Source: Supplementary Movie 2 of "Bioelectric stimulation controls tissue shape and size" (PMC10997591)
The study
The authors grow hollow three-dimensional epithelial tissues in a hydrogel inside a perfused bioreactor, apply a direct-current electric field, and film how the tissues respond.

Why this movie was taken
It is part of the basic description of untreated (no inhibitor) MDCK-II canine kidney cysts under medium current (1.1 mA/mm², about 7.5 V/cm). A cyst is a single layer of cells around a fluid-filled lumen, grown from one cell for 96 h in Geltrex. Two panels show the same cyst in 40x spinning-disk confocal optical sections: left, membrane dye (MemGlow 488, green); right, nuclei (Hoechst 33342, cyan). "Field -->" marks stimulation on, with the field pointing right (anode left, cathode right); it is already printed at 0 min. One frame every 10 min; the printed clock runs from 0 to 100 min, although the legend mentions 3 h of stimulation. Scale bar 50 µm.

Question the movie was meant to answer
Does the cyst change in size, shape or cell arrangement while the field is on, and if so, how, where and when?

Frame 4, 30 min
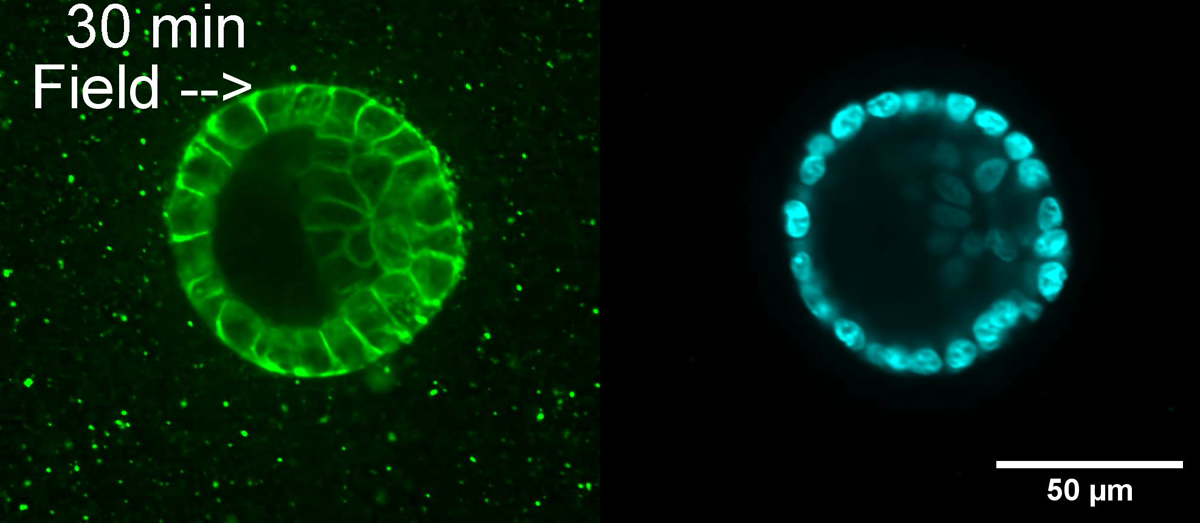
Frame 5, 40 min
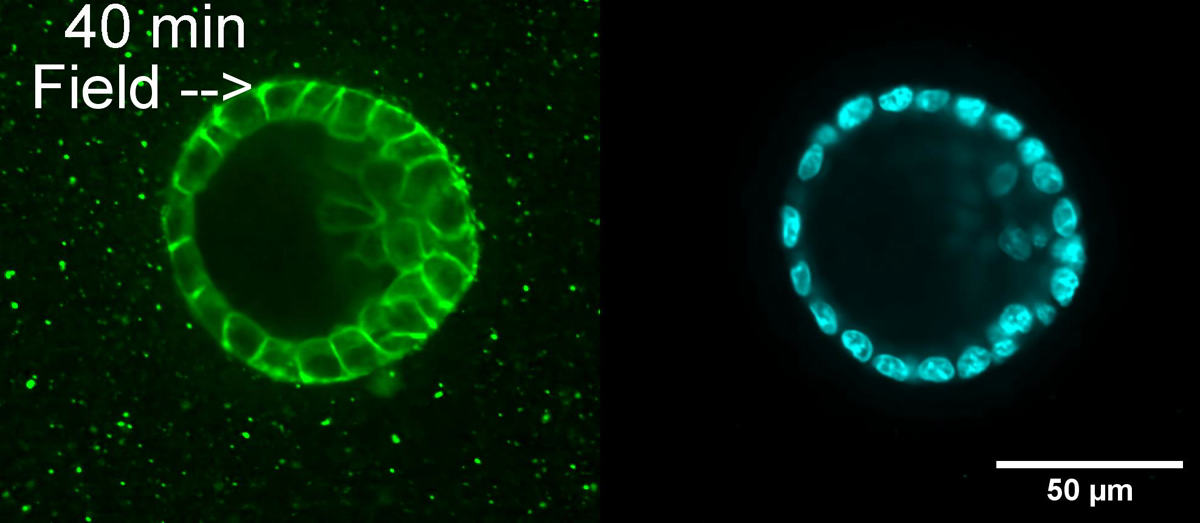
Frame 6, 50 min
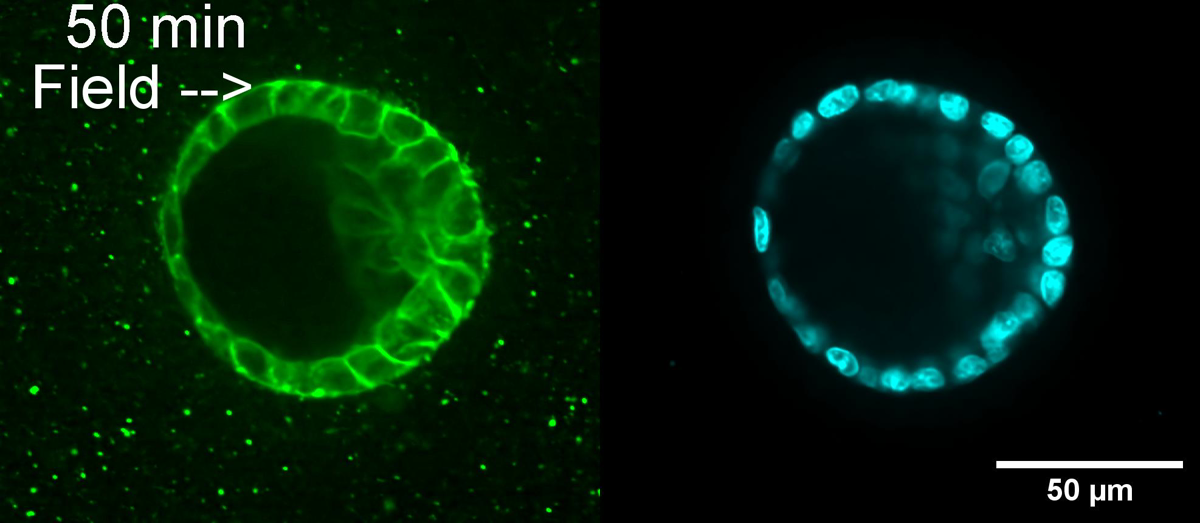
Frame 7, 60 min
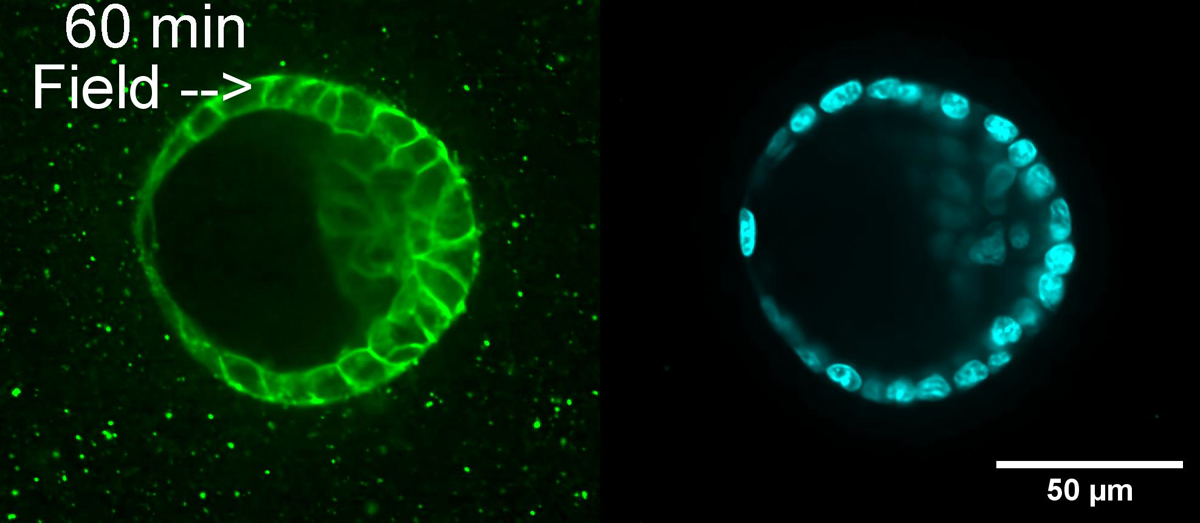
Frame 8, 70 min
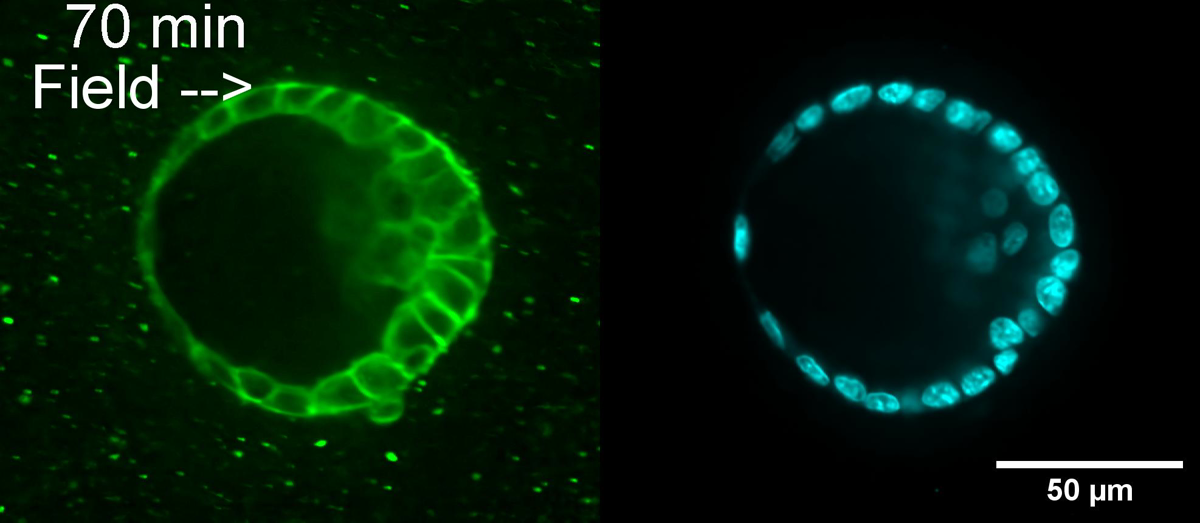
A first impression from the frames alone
One epithelium becomes squamous toward the anode and stays columnar toward the cathode. Seen: anode-facing cells shorten from 15-20 µm to about 12 µm at 30 min, 8 at 40, 5 at 50 and 4 at 60, while cathode-facing cells stay about 20 µm tall. The result is about a fivefold height difference aligned with the field. Inference: a shared lumen pressure alone would thin a uniform wall evenly, so the field must add a directional cue, or a pre-existing weak side must yield. Clear anode thinning at 30 min comes about one frame before flank sliding is measurable, so local yielding may start before tissue movement.

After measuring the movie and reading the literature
Electric field flattens one side of hollow tissue
In an electric field, the wall of this hollow ball of kidney cells became about four times thinner on the positive-electrode side but stayed tall on the other, a result the source paper itself reports, measures and attributes to cells migrating toward the negative electrode.

Tests that could not be run come first: field-free or osmotic inflation under the same confocal imaging, and sampling fast enough in 3D to order thinning and cell movement. The cause is therefore not tested here.

The observation is real in this one cyst. The anode-facing wall falls from 17-20 µm in the first 20 min to 11.5 µm at 30 min, 5.2 µm at 60 min and about 4 µm from 80 min, while the flanks lose about 40%. Cathode-facing cells remain roughly 15-25 µm tall by grid reading, since the automatic measure fails there. The ratio, four to six, agrees with the first reader's fivefold. Rim nuclei in the anode half fall from 14 at 10 min to 6 at 100 min, and in the cathode half rise from 11 to 21.

The interpretation is partly supported. A directional cue is needed. A weak anode side was not present at the start here, although the Movie 8 cyst did begin thinner on that side. Movie 8 builds the asymmetry with almost no growth in cross-section. In Movie 7 thin and thick sides swap after reversal, and with the PI3K inhibitor polarity is opposite. In all, 4 of 5 movies opened repeat it, and the fifth is the expected inversion.

The suggestion that the wall yields before the tissue moves is undecided. Between 20 and 30 min the wall thins 1.5-fold while nuclear spacing predicts about 1.28-fold and the arc to one flank nucleus about 1.18-fold. This runs in the reader's favour, but thickness quartiles at 30 min allow 1.22 to 1.6-fold, and the volume estimate depends on the angular window.

The best explanation, inferred, is that cells crawl toward the cathode around a closed shell, stretching the pole they leave and crowding the one they reach, while inflation adds general thinning.

All of this is in the source paper (PMC10997591), the nearest paper opened. It cites this movie for the thinning and thickening and uses the words squamous and columnar. Fig. 4 measures lumen displacement and junction length; Fig. 5 gives tracks and PI3K reversal. Supplementary Fig. 14 shows 17 cysts, 15 clearly thinner on the anode side by my unblinded eye. Supplementary Fig. 16 plots junction length against angle, and Supplementary Fig. 17 finds no directed gel strain. The proposed angular survey and field reversal were already done; an osmotic or forskolin comparison of asymmetry was not found in the passages read. What remains new is a time course in one cyst. It should score low.

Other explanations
1. Lumen pressure alone on a pre-existing weak side (under 5% for the general effect): the anode wall was not thinner at the start here; Supp. Fig. 16 finds no length-position relation before stimulation; Movie 7 swaps sides. Against this rejection: in Movie 8 the anode side was already thinner at 0 min (14.5 against 19.5 µm), with the field label already on. 2. Local field-induced yielding at the anode before movement (about 10%): at 30 min thinning exceeds stretch by about 15-30% in our measures, within thickness error; needs faster 3D imaging, not available. 3. Passive electrokinetic shear or gel deformation (about 3%): Supp. Fig. 17, cell-free gels, shows no directed strain; stem-cell spheroids thin on the opposite side (movie not opened); drug reversal. 4. Focus drift or oblique section (about 2% as full cause): cells seen behind the cathode side show some obliquity, but nuclear redistribution and other cysts agree.

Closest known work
PMC10997591 (source, opened): the same finding in the same words, with population statistics and perturbations; it gives before/after values, so only a one-cyst time course is left as new. PMC8962779 (opened, searched for 'cyst' and 'cathode', no matching passage): by its abstract, programmed collective migration in large epithelia, not closed shells. PMC10925272 (not opened, abstract only): model of uneven velocities in electrotaxing monolayers; flat tissue. PMC10690596 (not opened, abstract only): mechanics of inflated epithelial domes; pressure without field.

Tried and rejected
Automatic cathode thickness: unreliable from oblique cells and debris; replaced by grid reading. The script fails on Movie 7 (values jump between about 3 and 29 µm), so it is judged by eye. Movie 1 cathode values at 0-30 min and from 130 min discarded. My first conclusion that thinning and spreading keep step within 10% was withdrawn: it holds for only some angular windows; 0 min and post-60 min points are off in every window but the widest at 70 min. Movie 1, labelled isotropic, also thins more at the anode (11.8 to 4.0 µm, against 16.8 to 11.2 µm at the cathode, 40 to 100 min); one cyst, not pursued.

